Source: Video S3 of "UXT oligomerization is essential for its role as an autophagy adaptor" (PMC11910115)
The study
The authors model the structure of UXT, which binds the autophagy receptor p62, and test in cells and in Xenopus tropicalis how its assembly state relates to its handling of misfolded proteins such as SOD1(A4V), an aggregation-prone mutant used here as an amyotrophic lateral sclerosis model.

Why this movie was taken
It tests motor function in tadpoles. RNA was injected into the two dorsal blastomeres, precursors of the central nervous system: EGFP-SOD1(A4V) or control EGFP, plus UXT or control mCherry, with mCherry tracer. Five labelled panels, side by side: Control RNA; A4V; A4V + UXT WT; A4V + UXT(C'A4), alanines replacing the FFLE motif of the C-terminal β hairpin; A4V + UXT(C'A4)-hub, the same mutant fused to the CaMKII hub, a known oligomerizing domain. Each panel shows one tadpole in one well of a 24-well plate, under a dissection microscope; no fluorescence is shown. Each tail was touched at least three times with a plastic microloader tip. No clock or scale bar is visible in the supplied frames; playback speed is not stated.

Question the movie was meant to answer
How does each tadpole respond to tail touch, and does the response differ between the injected RNAs?

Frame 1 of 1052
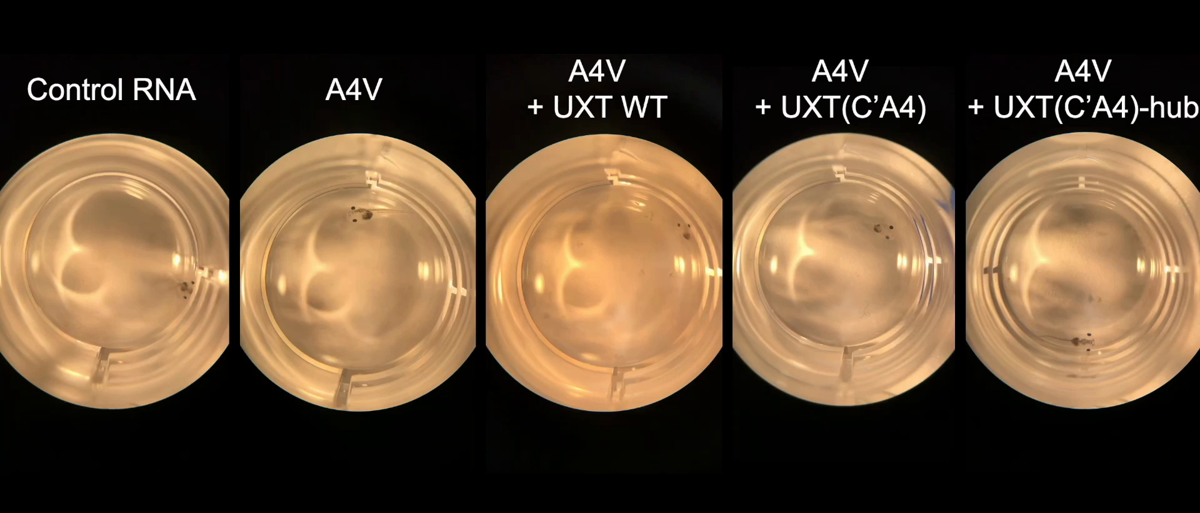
Each well holds one Xenopus tropicalis tadpole, whose escape circuit is about to be tested. In Xenopus generally, touching the tail skin excites mechanosensory neurons, Rohon-Beard cells in young tadpoles, which drive spinal and hindbrain interneurons. Motor neurons then contract the segmented axial muscle, first on one side and then in left-right alternation, so the animal bends and swims off. The reflex therefore reads out the whole chain from skin to muscle, and a failure alone would not say which link broke.

RNA placed in the dorsal blastomeres should load much of the central nervous system with SOD1(A4V), which misfolds and could impair neurons. UXT, which binds the autophagy receptor p62, may help them handle it. The C'A4 mutant asks whether this needs the FFLE motif, and the hub fusion asks whether imposed oligomerization can substitute for it.

No probe is visible yet, so this is the state before touch. All five tadpoles lie toward the periphery of their wells, recognizable by paired dark eyes and head pigment, while their transparent bodies and tails barely show. The A4V animal has no obvious gross head defect at this resolution. One frame cannot distinguish rest from paralysis; that requires the touch.

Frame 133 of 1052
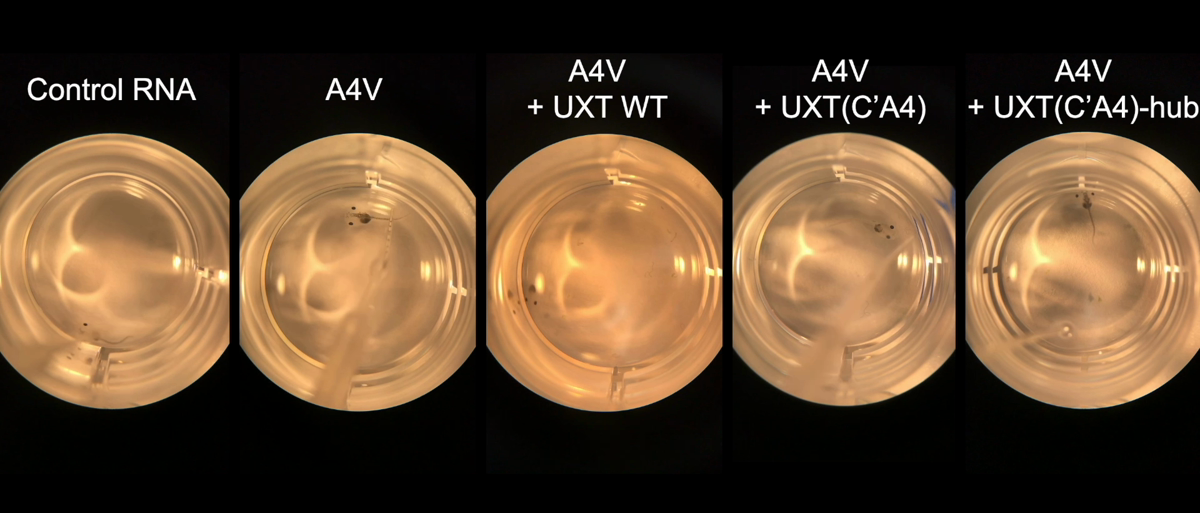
Swimming circuits are working in three animals, while the A4V tadpole gives the first sign of a motor deficit. The control tadpole leaves its resting place as the probe enters the far side of its well, then travels along the wall with its tail curved, then wavy, as expected when the two sides of the axial muscle alternate. The probe is not at its tail and the animal swims toward it, so the trigger could be vibration, water movement or spontaneous activity. The UXT WT tadpole circles about half its well with no probe visible, so its swimming also shows motor competence, not yet touch sensitivity. The UXT(C'A4)-hub tadpole turns with the probe close by, swims head-first to another part of the wall and stops; its panel cuts from an opening still to a clip already under way, so the start of that response is not shown.

The A4V tadpole barely shifts although the probe reaches it and is then held across the region of its tail. Misfolded SOD1 may be impairing its neurons, but a sensory, central or motor failure would look alike. The UXT(C'A4) tadpole also stays put, but the probe is only now entering its well, so it remains untested.

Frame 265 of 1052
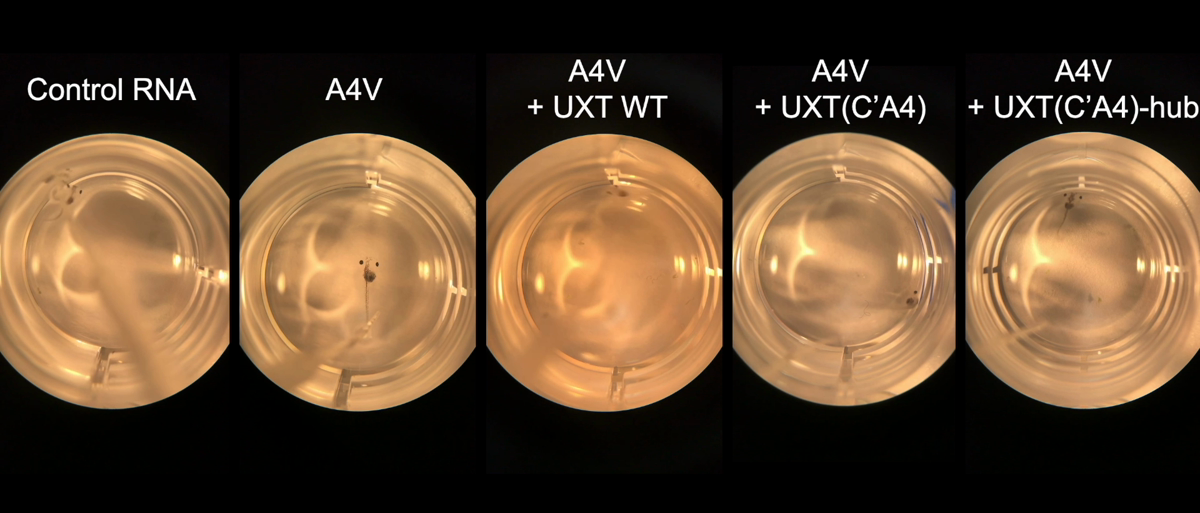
The A4V and UXT(C'A4) tadpoles are moved by the probe rather than by their own muscle, while the control and UXT WT tadpoles keep swimming. The control follows its wall with a curved, undulating tail, and the UXT WT animal completes much of a lap head-first, most of it before the probe reappears. Their motor circuits can sustain rhythmic output, though the UXT WT swimming remains weak evidence for touch sensitivity.

The probe crosses the A4V tadpole's tail, bends it at the point of contact and pulls; the body swings round behind it and then drifts tail-first, slowing steadily to a stop in mid-well. That is passive dragging. The animal then lies straight and still, even as the probe returns near its tail tip. Contact was therefore real and no swimming followed, consistent with a failed sensory, central or motor link.

The UXT(C'A4) tadpole holds still through a long close approach. As the probe pulls back across its tail region, its body is carried along, turns, and drifts down the wall tail-first before stopping. This also looks like towing, so it is not evidence of a motor response. The hub tadpole barely shifts, with the probe well away, so its stillness is not a failed response.

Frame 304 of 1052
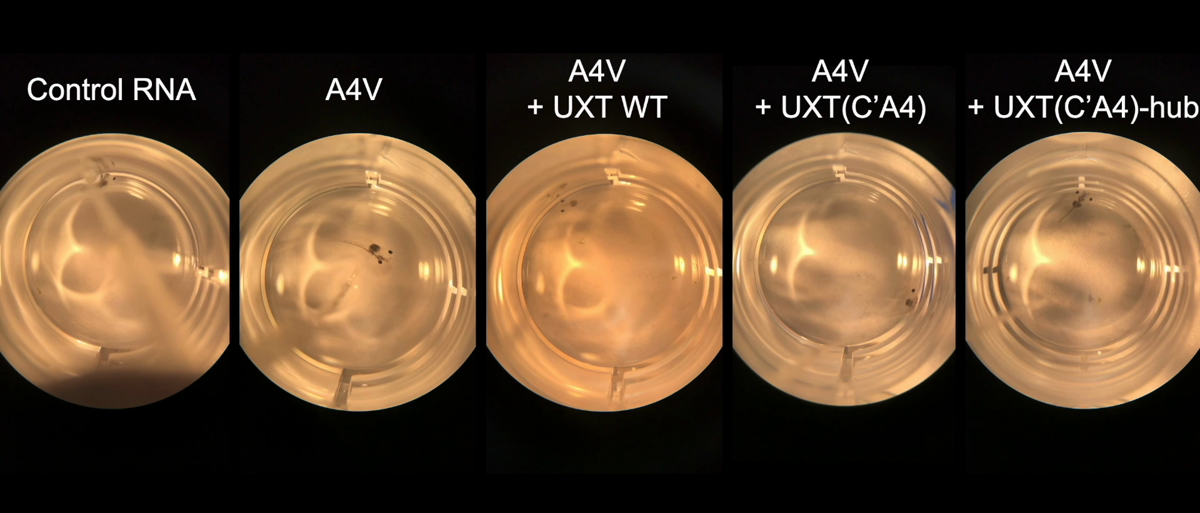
The A4V tadpole is turned by the probe again, so this is not good evidence that its touch pathway is working. It stays straight while the probe lies against its tail. Then, as the probe moves, the tail is bent round with its end at the probe tip, and the head swings through more than a right angle. The body then moves sideways and backward rather than along its head direction, with its tail straightening, as expected when a limp body is levered round by its tail. Some contraction of the axial muscle cannot be excluded, because the swing takes only a frame or two, but no swimming follows. SOD1(A4V) could be blocking excitation, motor output or muscle activation, which this cannot separate.

The control and UXT WT tadpoles advance slowly along their walls, the control with its tail curved as the probe closes in. The UXT(C'A4) animal stays put and the hub animal only shifts slightly, with no clear tail contact, so neither adds a test.

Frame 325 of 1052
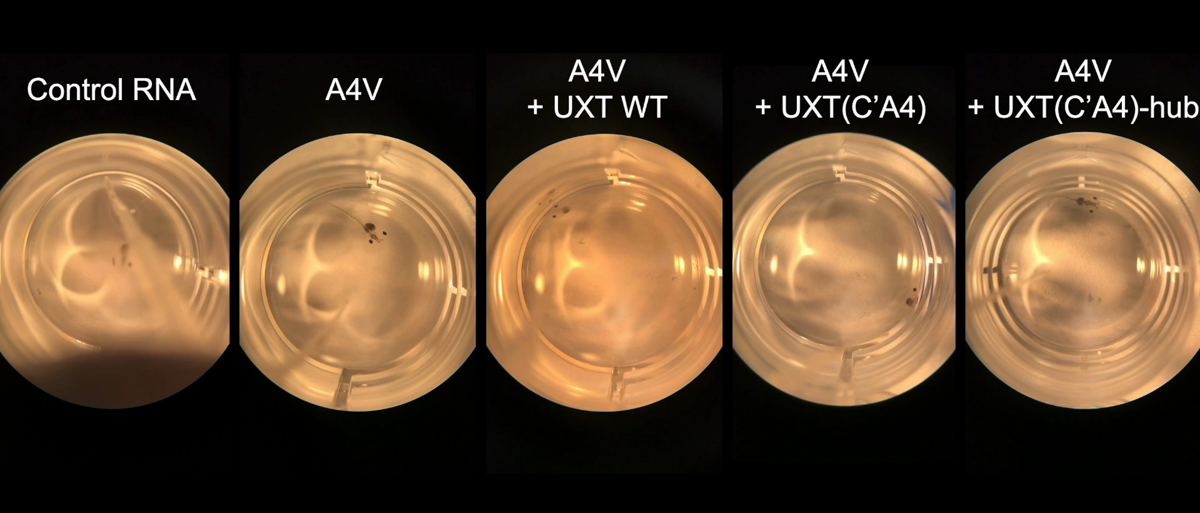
The control tadpole gives the clearest touch-evoked escape so far. The probe works at its tail beside the wall, and its tail bends while its head stays in place for several frames. It then leaves the wall abruptly, crossing to mid-well within the last few frames, its head pigment smeared by the speed. The link from touch to a strong burst of swimming therefore works in this animal. In hatchling Xenopus, excitation in hindbrain neurons that drive swimming can build for nearly a second after a brief touch before it reaches threshold (PMC6292811). The hold before departure could be such a build-up, or simply the time before firm contact, and the frames cannot separate the two.

The A4V tadpole, by contrast, drifts slowly backward with a straight body and loses speed as it goes. That is what is left of the probe's push, with no propulsion of its own. The UXT WT, UXT(C'A4) and hub animals stay almost in place without clear tail contact, so their stillness says nothing yet about rescue.

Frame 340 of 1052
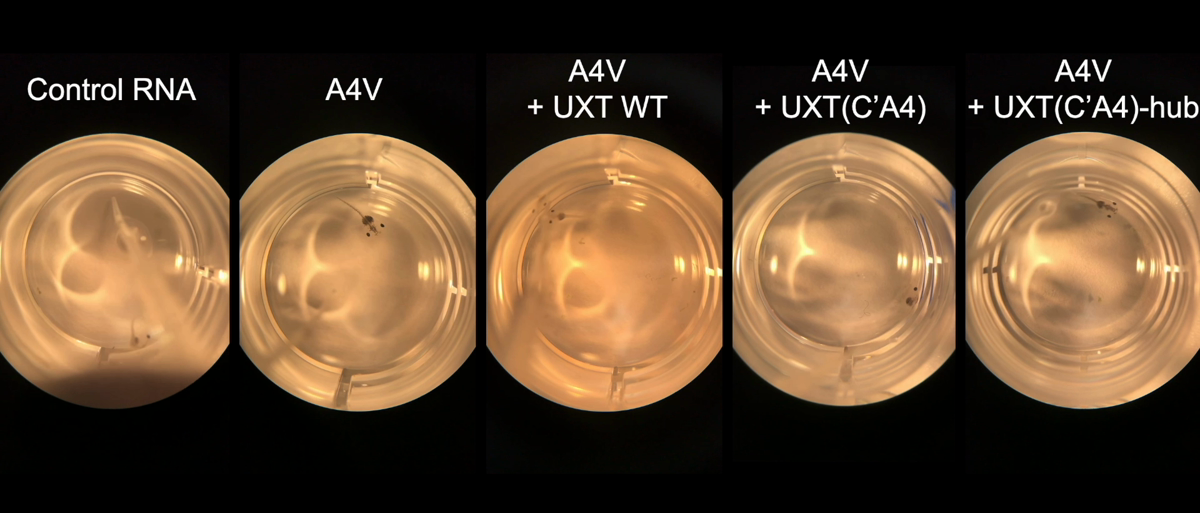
The control tadpole's escape outlasts its trigger: it swims from mid-well to the opposite wall while the probe stays behind near the starting wall. It travels head-first, and its tail passes through an S-shaped wave and then a sharp sideways bend, so its own axial muscle, not a push, is driving it. In Xenopus generally, brief skin input can start a spinal and hindbrain rhythm that sustains itself through excitatory interneurons, with reciprocal inhibition alternating the sides. Forward progress slows at the wall and its head turns along it. In young tadpoles, head contact can stop swimming through inhibition, but here the wall may simply block its path.

The A4V tadpole shows only a slight reorientation and no propulsion. The hub tadpole shifts a short way along its wall as the probe seems to approach behind it, possibly a weak response, but contact is unclear. The UXT WT and UXT(C'A4) animals barely move and add no test.

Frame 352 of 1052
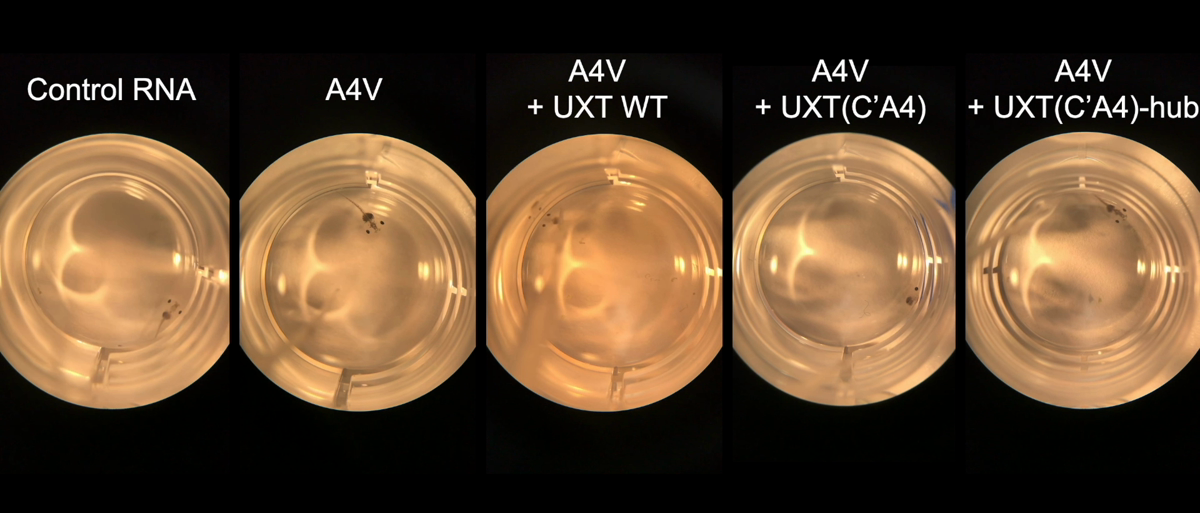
The control tadpole's escape continues past its encounter with the wall: it turns and travels head-first along it while the probe withdraws. The wall therefore redirected the animal rather than ending the bout, which weakens my earlier suggestion that head contact might stop it. The pathways for propulsion and steering are both working. Its tail now trails almost straight, after the sharp bends seen during the launch, so it is probably cruising with small tail-tip beats or gliding. In Xenopus generally, spinal output weakens after the initial burst, but these frames are too widely spaced to resolve individual tail beats.

The hub tadpole creeps a short distance head-first along its wall with the probe behind it. This could be weak swimming or water movement, and is far from the control's escape. The A4V tadpole stays put, and the UXT WT and UXT(C'A4) animals hardly move. None shows clear tail contact in this interval, so their stillness is not evidence of a failed response.

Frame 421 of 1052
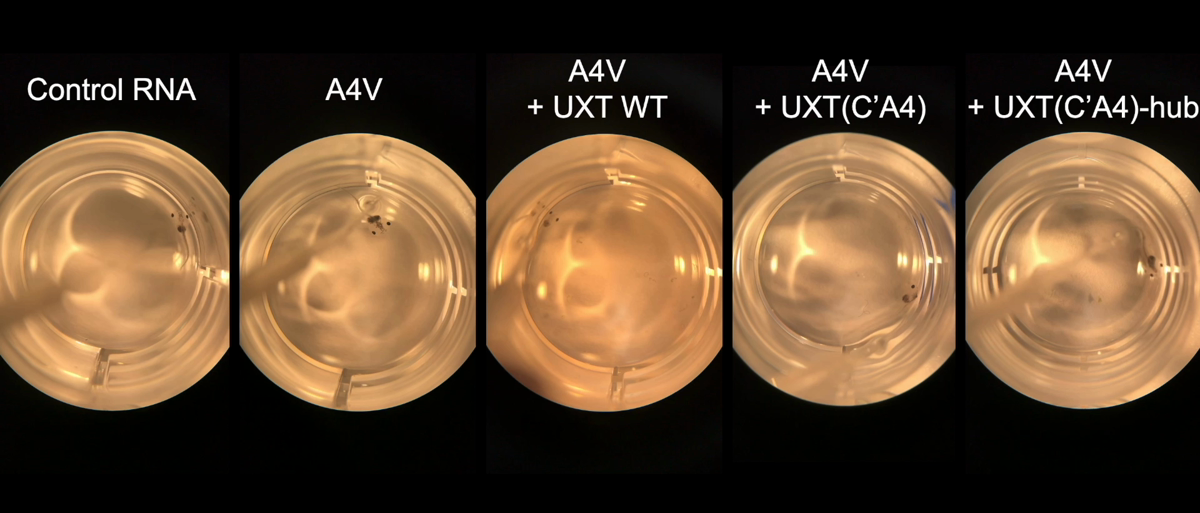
The control tadpole's swimming rhythm is still running with the probe absent for most of this interval. The animal follows the wall head-first, quickly at first and then at about half that pace, while its tail bends through changing curves. That corrects my earlier suggestion of gliding: axial muscle is probably still being driven, with weaker spinal output after the launch. In other Xenopus work, swimming slows as excitatory drive declines and inhibition builds up, though these frames cannot identify the cause.

The hub tadpole adds its best evidence of touch responsiveness since its first escape. It creeps along its wall as the probe works behind it, then advances faster at the end, always away from the probe. Active swimming is now more likely than water movement, but contact remains unclear.

The UXT WT tadpole first shifts sideways and back along its wall as the probe beside it withdraws, probably drawn along. It then pivots and moves slowly head-first the other way, so its own muscle can still steer it. The A4V animal only reorients slightly although the probe works right at its tail, another candidate missed response. The UXT(C'A4) animal is only just being approached.

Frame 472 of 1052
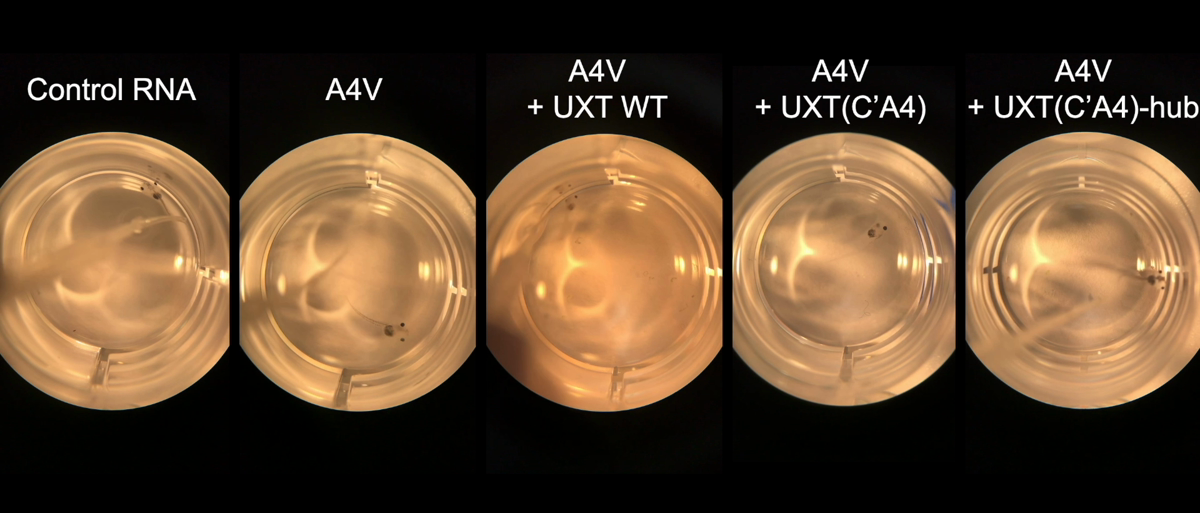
The A4V tadpole crosses the middle of its well, but the probe carries it for much of the way. The probe lies across the base of its tail, sweeps toward mid-well and takes the body with it in a few frames, the tail curling around the contact. Once released, the animal rolls partly onto its side and keeps moving with a straight, still body, travelling sideways to its head direction and slowing smoothly. An animal driving itself would travel head-first with its tail bending, so this is mostly passive. The abrupt curl could include a brief contraction of axial muscle, but no swimming rhythm follows. A failed or very weak link between touch and the motor neurons therefore remains the simplest reading, and SOD1(A4V) could be the cause.

The UXT(C'A4) tadpole is displaced in the same way. With the probe at its tail it is swept off the wall, then drifts sideways and backward with its tail trailing out straight. It shows no escape of its own.

The control and UXT WT animals only creep along their walls as probes work near their tails, while the hub animal barely shifts. Even the control's response varies between approaches, so single trials cannot rank rescue.

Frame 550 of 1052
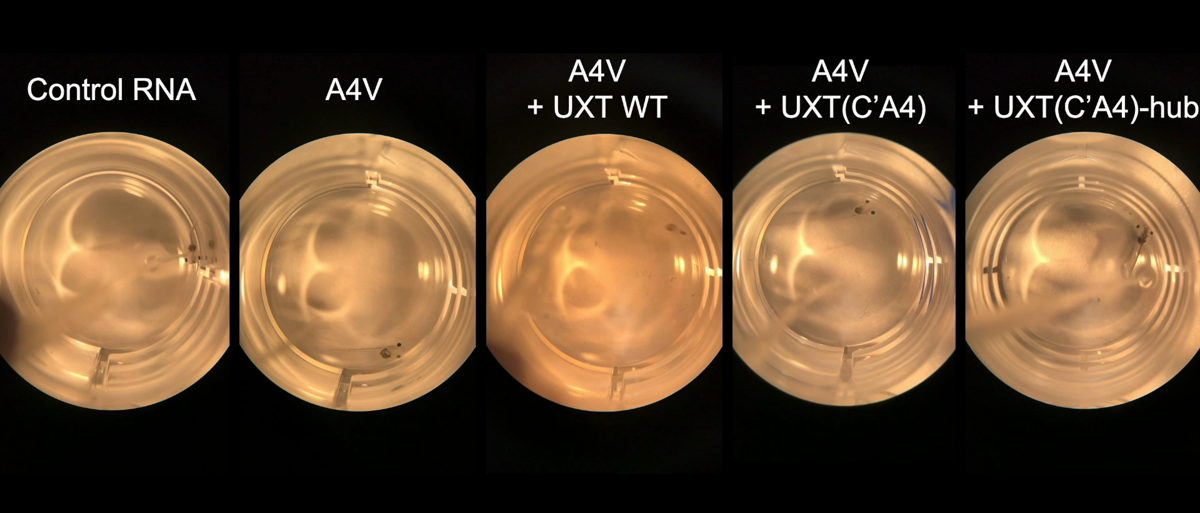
The UXT WT tadpole gives its first probe-associated launch, its earlier swimming having perhaps been spontaneous. It stays by the wall while the probe works in its well, then pulls away head-first and is well across by the last frame, its head smeared by speed. Its touch pathway probably works, but tail contact is not resolved. The delay could mean late contact, or skin input needing to sum before spinal and hindbrain neurons reach threshold.

The control tadpole reverses instead of sprinting. With the probe at its tail, its head turns inward within a frame or two, and it then swims back along the wall with its tail trailing, continuing after the probe withdraws. Stronger contraction on one side would produce such a turn.

The A4V tadpole coasts to a stop near the wall and then lies motionless with no probe near, adding nothing to the push it received. The UXT(C'A4) animal likewise drifts to a halt and holds still as the probe enters. The hub tadpole turns, bends and creeps along its wall ahead of the probe, a weak response at most.

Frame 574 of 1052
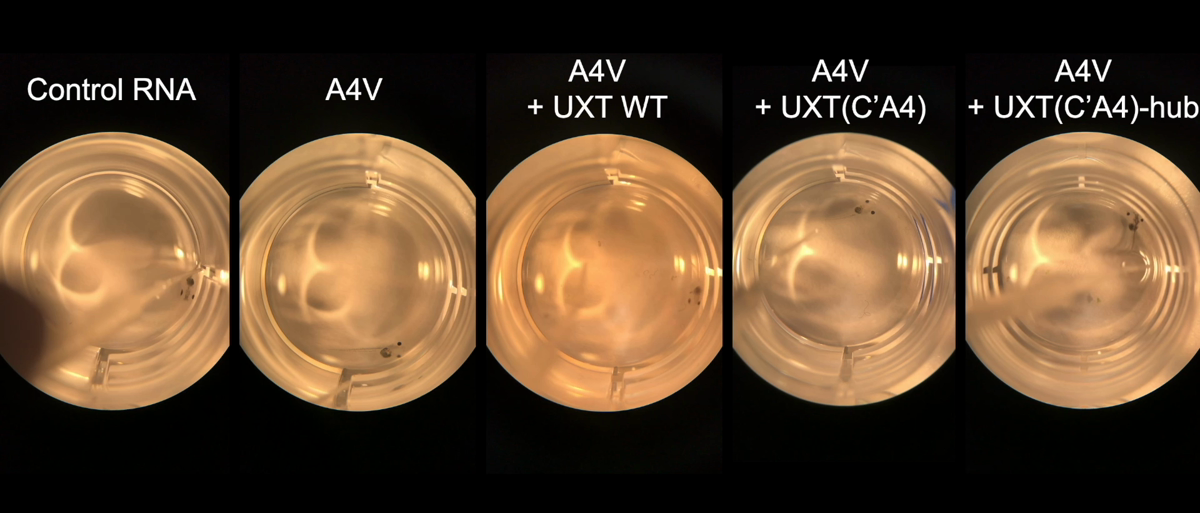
The UXT WT tadpole's launch becomes a complete escape bout. It reaches the wall opposite the probe, turns and follows it head-first while the probe stays well behind, so its spinal rhythm outlasts the trigger and its steering works. Progress slows along the wall, as in the control's earlier escape. That makes touch-evoked swimming more convincing for this animal, although one bout cannot show that UXT cleared or contained SOD1(A4V).

The control tadpole makes another turn rather than a dash. With the probe close, its head swings from facing the wall to pointing along it, its tail passes through a curve, and it moves off slowly with its tail trailing. Asymmetric axial contraction followed by weak swimming would do this, and the wall ahead probably favours turning.

The hub tadpole only reorients and shifts slightly despite the nearby probe. The UXT(C'A4) animal stays put without clear contact, and the untouched A4V animal remains at rest, so neither adds a test.

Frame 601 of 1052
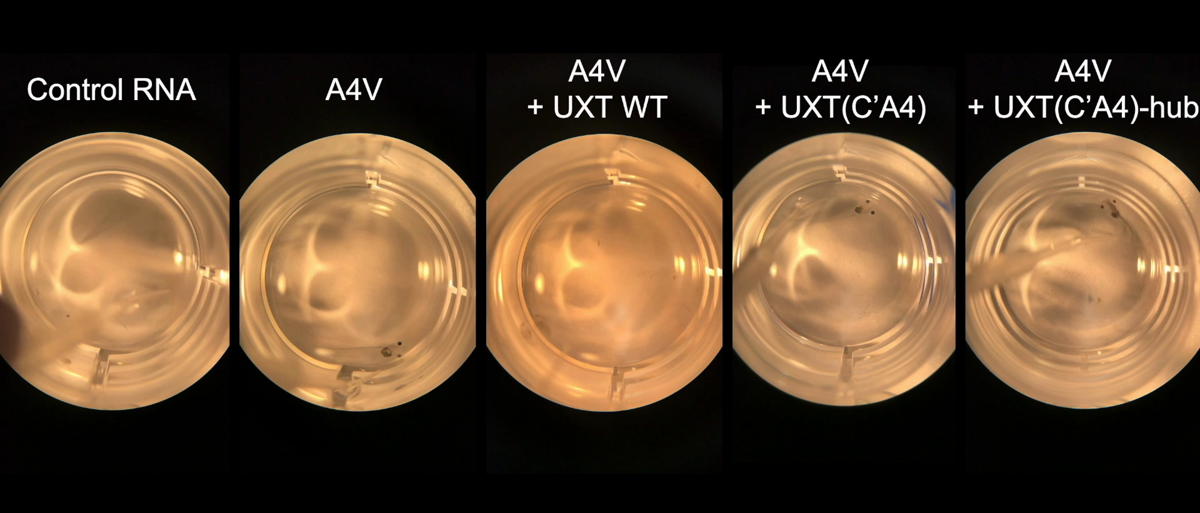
The control tadpole converts its slow turn into another full escape, and this one carries it toward the probe's shaft. Its head swings away from the wall with the probe at its tail, and it then crosses most of the well head-first and passes beneath the shaft. Its tail runs through a curve and then an S-shaped bend, so alternating axial contraction is driving it. The escape is probably steered by which side contracts first and by the nearby wall, rather than aimed away from the probe.

The UXT WT tadpole keeps following its wall without a probe until it is lost against the rim, extending its self-sustained bout. The hub tadpole bends into a tight curve as the probe works beside it and turns its head, but gains little distance. Its muscle probably contracts strongly on one side without establishing left-right alternation, though the probe could be pushing its tail.

The UXT(C'A4) tadpole stays put as the probe nears its tail, but contact is unresolved. The A4V animal remains at rest.

